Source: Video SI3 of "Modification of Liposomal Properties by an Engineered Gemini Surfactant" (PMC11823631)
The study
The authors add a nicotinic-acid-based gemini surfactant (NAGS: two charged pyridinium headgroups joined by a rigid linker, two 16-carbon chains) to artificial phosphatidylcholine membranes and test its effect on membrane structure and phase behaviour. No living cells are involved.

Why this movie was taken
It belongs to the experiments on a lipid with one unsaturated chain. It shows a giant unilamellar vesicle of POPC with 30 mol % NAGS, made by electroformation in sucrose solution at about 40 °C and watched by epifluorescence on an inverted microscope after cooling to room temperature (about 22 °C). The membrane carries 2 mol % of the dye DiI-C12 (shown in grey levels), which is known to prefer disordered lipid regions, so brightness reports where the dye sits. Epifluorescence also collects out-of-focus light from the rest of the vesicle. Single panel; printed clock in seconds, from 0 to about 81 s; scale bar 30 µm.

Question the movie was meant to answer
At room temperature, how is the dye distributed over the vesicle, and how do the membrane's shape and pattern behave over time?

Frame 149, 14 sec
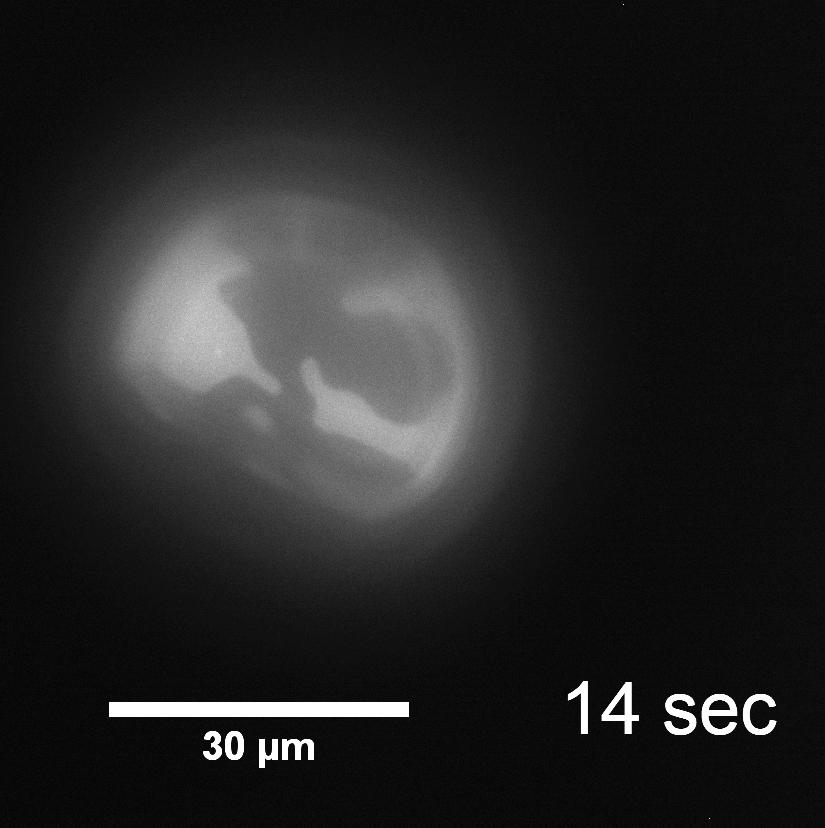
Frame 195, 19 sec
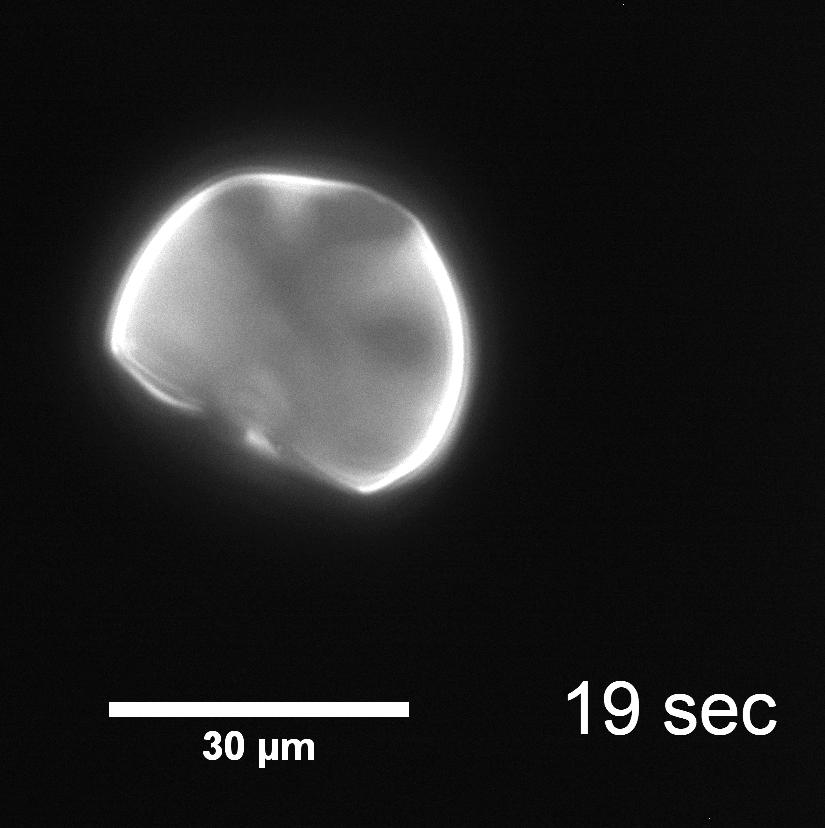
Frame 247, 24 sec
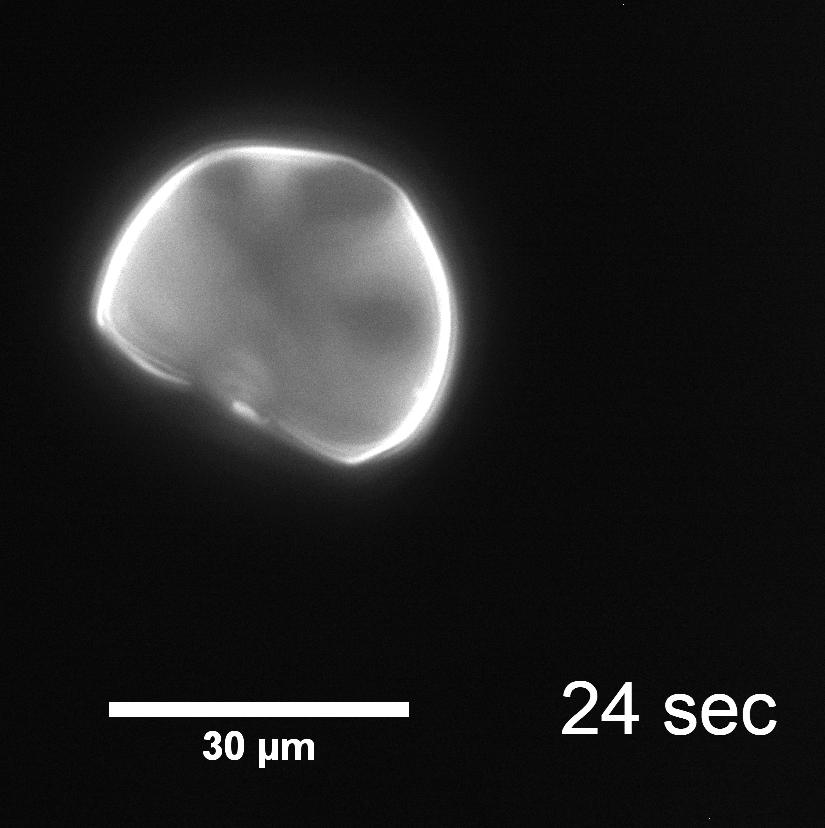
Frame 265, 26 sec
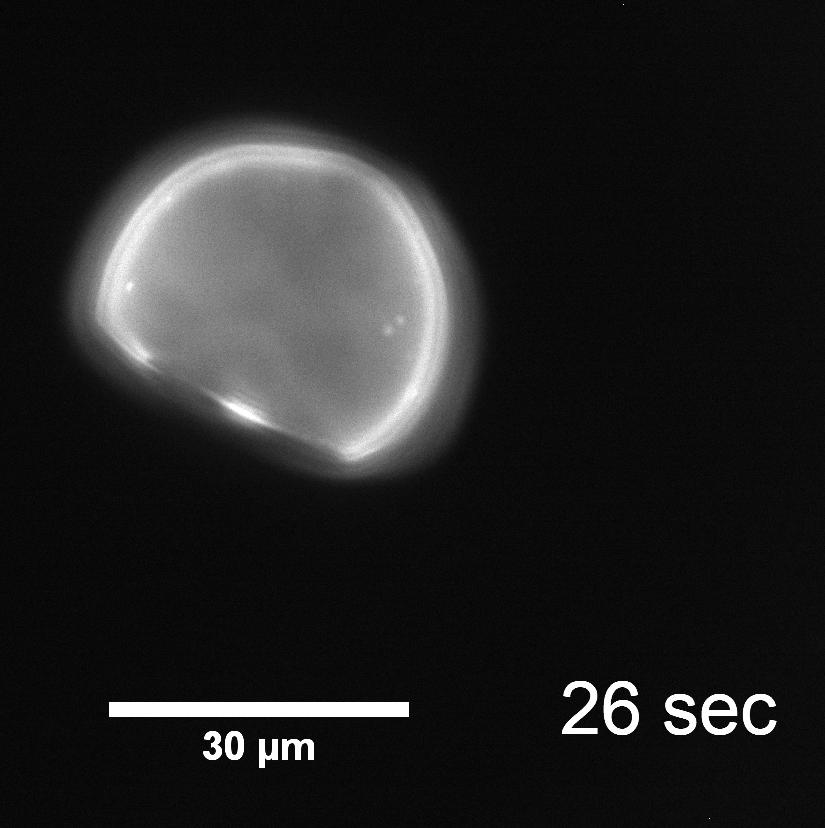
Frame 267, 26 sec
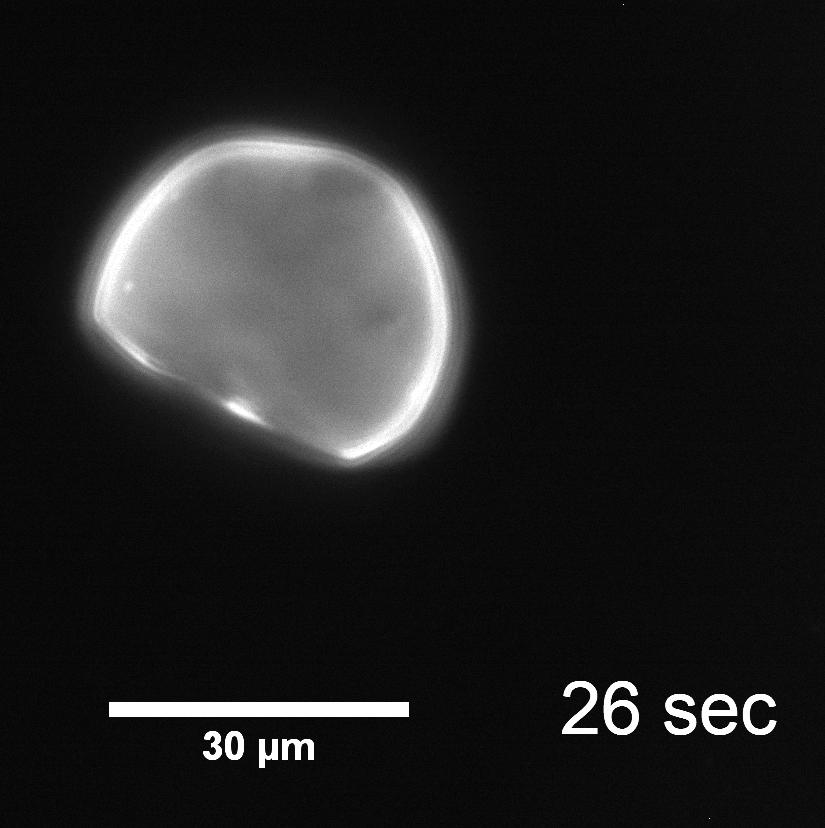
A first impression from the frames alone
The dye-poor phase on the cap is one continuous flower-like domain whose lobes and dye-rich arms persist. Seen: every time focus reaches the cap, the same connected dye-poor centre appears. Its rounded lobes are up to about 11 µm wide, and the dye-rich arms between them, one about 1 µm wide, neither merge nor retract over about 44 s. Established: line tension normally rounds micrometre-sized fluid domains within seconds, and similar flower-shaped solid domains are described in DPPC/DOPC vesicles (PMC11043355). Inference: NAGS, a charged gemini surfactant, may form a solid-like domain with POPC that grew from one or very few nuclei on cooling. A shape this extended is more specific than 'phase separated', and the background does not predict it.

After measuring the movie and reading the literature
Flower-shaped dark membrane patch keeps its shape
In the one vesicle filmed (an unsaturated lipid plus a gemini surfactant), the dye-poor membrane on one side is a lobed, flower-like patch that does not round up over tens of seconds, as a solid patch would behave; the paper already pictures it but does not analyse its persistence.

What could not be tested comes first: there is no photobleaching recovery, no filmed cooling, no z-stack and only one POPC-NAGS vesicle. Solidity is therefore inferred.

The shape is real. In 4 of 4 episodes when focus reaches the cap, at about 14, 41, 46 and 55-58 s, one connected dye-poor centre appears with rounded lobes and bright arms between them. The opposite cap looks nearly uniform, though the lower edge is hidden.

Persistence was tested by alignment. From 41 to 58 s the boundaries superimpose, with dark overlap of 0.93-0.99; a mirror image scores 0.71, and a similar fit on Video SI1, where clusters move, falls to about 0.7. The 14 s view does not align flat. Turning it rigidly on a sphere raises the match from 0.74 to 0.86 (mirror 0.76): core, right lobe and arm tips then coincide, but the upper lobes, near the rim at that time, do not. Those lobes also look 10-20% wider by 58 s. Rotation can explain this; slow growth is not excluded. No arm merges or retracts. The core is about 10 µm across, lobes 6-10 µm, and the clearest arm about 2 µm, with 1 µm only at tips.

A fluid patch with ordinary line tension should lose such bays within seconds (inference). A solid-like patch in a fluid matrix is the simplest reading, and the authors use related reasoning for DMPC-NAGS, whose domains aggregate without coalescing. Growth from one or few nuclei is not supported. The beaded clusters in both DMPC-NAGS movies and in Fig. 4B make sticking and fusing of round domains as likely. A viscous ordered liquid remains possible. A test of rim shape against brightness was inconclusive.

The paper already pictures this pattern in Fig. 4C, by eye the same vesicle, as 'structured domains', and Scheme 2 proposes NAGS-rich ordered domains. It cites the movie only for undulations of the bright phase. Flower-shaped solids in fluid vesicles are known from DPPC/DOPC (PMC11043355), six-fold and covering 12-14% of the membrane; star-shaped ones with a synthetic amphiphile are known from PMC6418688. What is left as new is measured persistence of an irregular lobed domain in a charged gemini surfactant mixture, in a single vesicle: a modest new case of a known kind.

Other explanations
1. Route: round gel domains aggregated and fused, rather than one crystal growing petals (about even odds within the solid reading). For: SI1, SI2 and the beaded domain of Fig. 4B. Against: no seams seen at this resolution.
2. Viscous ordered liquid or very low line tension (about 15%). For: no mobility data. Against: no cholesterol; static concave edges.
3. Shape pinned by the dented, folded side or by adhesion (about 7%). For: folds and a flat facet at the lower edge. Against: the vesicle drifts and turns and the pattern goes with it.
4. Several domains overlapping in projection (about 2%). Against: sharp edges in one focal plane; nearly uniform opposite cap.
5. Focus or bleaching artefact (about 1%). Against: same pattern in 4 of 4 refocusings.

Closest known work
Nearest, opened: PMC11043355, flower-shaped solid DPPC crystals in DPPC/DOPC vesicles, one per vesicle, flowers on larger vesicles. Same: one dark lobed domain in a bright fluid membrane. Differs: six-fold shapes and 12-14% solid area there; irregular lobes and a large part of one cap here, with a cationic gemini surfactant.
Opened: PMC6418688, a synthetic bolapolyphile with DPPC forms star-shaped ordered domains in free vesicles; saturated lipid, rigid core, six-fold.
Opened: PMC5859178, dark gel domains in DPPC:DPhPC vesicles, pattern set by cooling rate.
Abstract only: PMC11358708, bending-driven patterns of solid inclusions.
No other paper on gemini-surfactant domains in giant vesicles surfaced.
Left as new: only measured persistence of an irregular lobed domain in one POPC-NAGS vesicle.

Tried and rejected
A first segmentation merged the domain with the blurred outer rim; its shape numbers and 22-29 µm widths were discarded. A first registration returned nothing. Flat and affine fits of the 14 s view failed and were replaced by a sphere-rotation fit, which is only moderate and uses a free radius of 23-32 µm, larger than the vesicle, so its angles are not literal. The constant cap area is withdrawn as evidence because of a mask leak. Row-wise arm widths were cut by fixed windows; only the upper-arm shaft is used. Rim curvature against brightness was weak, with a saturated rim and a bad contour at the dent. Total solid area fraction was not attempted from one cap.

